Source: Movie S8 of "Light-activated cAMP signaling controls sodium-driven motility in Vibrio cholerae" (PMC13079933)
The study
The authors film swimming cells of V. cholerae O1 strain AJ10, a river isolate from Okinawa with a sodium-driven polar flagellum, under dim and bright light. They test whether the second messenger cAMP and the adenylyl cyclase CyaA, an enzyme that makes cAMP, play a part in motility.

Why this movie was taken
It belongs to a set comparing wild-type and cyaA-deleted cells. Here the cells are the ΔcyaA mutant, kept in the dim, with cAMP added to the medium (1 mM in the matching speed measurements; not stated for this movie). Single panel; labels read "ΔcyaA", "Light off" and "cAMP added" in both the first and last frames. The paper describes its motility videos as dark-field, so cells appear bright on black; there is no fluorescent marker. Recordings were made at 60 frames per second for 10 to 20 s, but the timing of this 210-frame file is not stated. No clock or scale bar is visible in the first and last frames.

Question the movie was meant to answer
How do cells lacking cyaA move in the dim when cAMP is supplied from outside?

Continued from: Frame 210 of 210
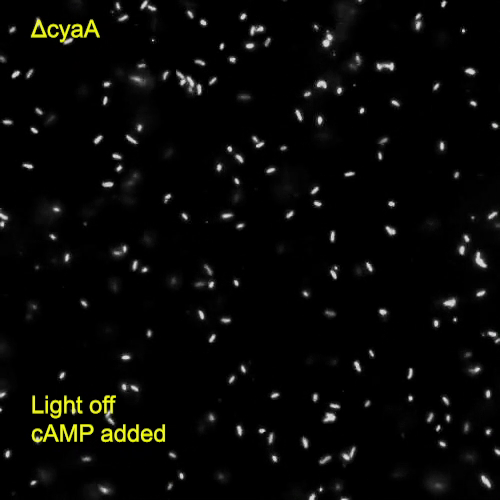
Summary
These *V. cholerae* rods each swim with a polar flagellum, whose motor in Vibrio generally is turned by sodium flowing in through PomA/PomB stators. Without CyaA, the cells should make little or no cAMP, so the added cAMP stands in for the missing messenger.

Swimming is under way from the start. Swimmers cover about two body lengths per 10 frames (most between one and a half and three) through frame 210, with no overall speeding up or slowing. The timing is not stated, and about one frame in eleven appears to have been dropped, because every tenth step is doubled. If acquisition was at 60 frames per second, the file spans just under 4 s.

Swimmers travel in unrelated directions among rods that keep their places, so flow is not carrying them. Paths bend clockwise more often than counterclockwise, probably from surface drag. About thirty clear reversals occur through the movie, the body keeping its axis while its travel flips, so motors switch. Some cells pivot almost in place for much of the movie, so poor progress need not mean an idle motor. Most contacts part, but a few last.

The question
This movie answers the question partly. In the dim with cAMP supplied, many ΔcyaA cells swim along straight or gently curved paths and reverse, while others creep, pivot or stay put. Frames 23, 42 and 54 show the sustained travel, frames 8, 29, 97, 162 and 202 reversals, frame 125 the pivoting, and frames 186 to 210 the same mixed motility at the end. The mutant can therefore build, power and switch flagella under these conditions.

The movie cannot show that cAMP caused this, whether speed was raised or lowered, or whether the mutant resembles wild type. It has no before-addition period, untreated mutant or wild-type cells, and any response was probably established before filming. Many tracks are too short to give a reliable switching rate.

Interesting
Run, reverse and probable flick. One rod left of centre swims up, reverses at about frame 97, backs up for nearly seven body lengths and then turns sharply near frames 124 to 129. Other V. cholerae work describes this sequence, with backward runs usually shorter than forward ones (PMC8478464). Another cell reverses twice, near frames 29 and 45, without a sharp turn. Comparing reversal and flick rates with and without cAMP would test whether the messenger affects switching as well as thrust.

Mostly clockwise paths. In short, smooth stretches of swimming, clockwise bends outnumber counterclockwise ones by about two to one, and strong bends, above 45 degrees, by about ten to one. The bias is firm; its cause is less so. In other work, forward runs along the bottom surface curve to the right, consistent with a pushing flagellum (PMC8478464), but the viewing side here is unknown. Tracking by depth with labelled flagella would separate pushing, pulling and the two glass faces.

A large fixed subpopulation. About 70 bodies, over 40% of those detected, keep their places throughout. They are very likely attached, but their motor state is mostly unknown; a few, such as the rod beside the T-shaped group and a short rod in the left half, pivot clockwise through three to five turns, so those motors work. cAMP-CRP is reported to inhibit V. cholerae biofilm formation (PMC7247823), and MSHA pili are needed for it (PMC7096442), so attached fractions could be compared with and without cAMP, and in mutants lacking these pili.

Lasting contacts with attached cells. A lone, fixed rod in the lower right is joined by swimmers near frames 50 to 54; the resulting T-shaped group persists and gains another cell near frame 192. Near the right edge, an upright rod alone until about frame 121 gains two partners by about frame 128 and keeps close company to frame 210. Swimmers may sometimes stick to attached cells; I am moderately confident, because overlap can mimic adhesion. Longer, three-dimensional tracking of differently labelled cells would test this.

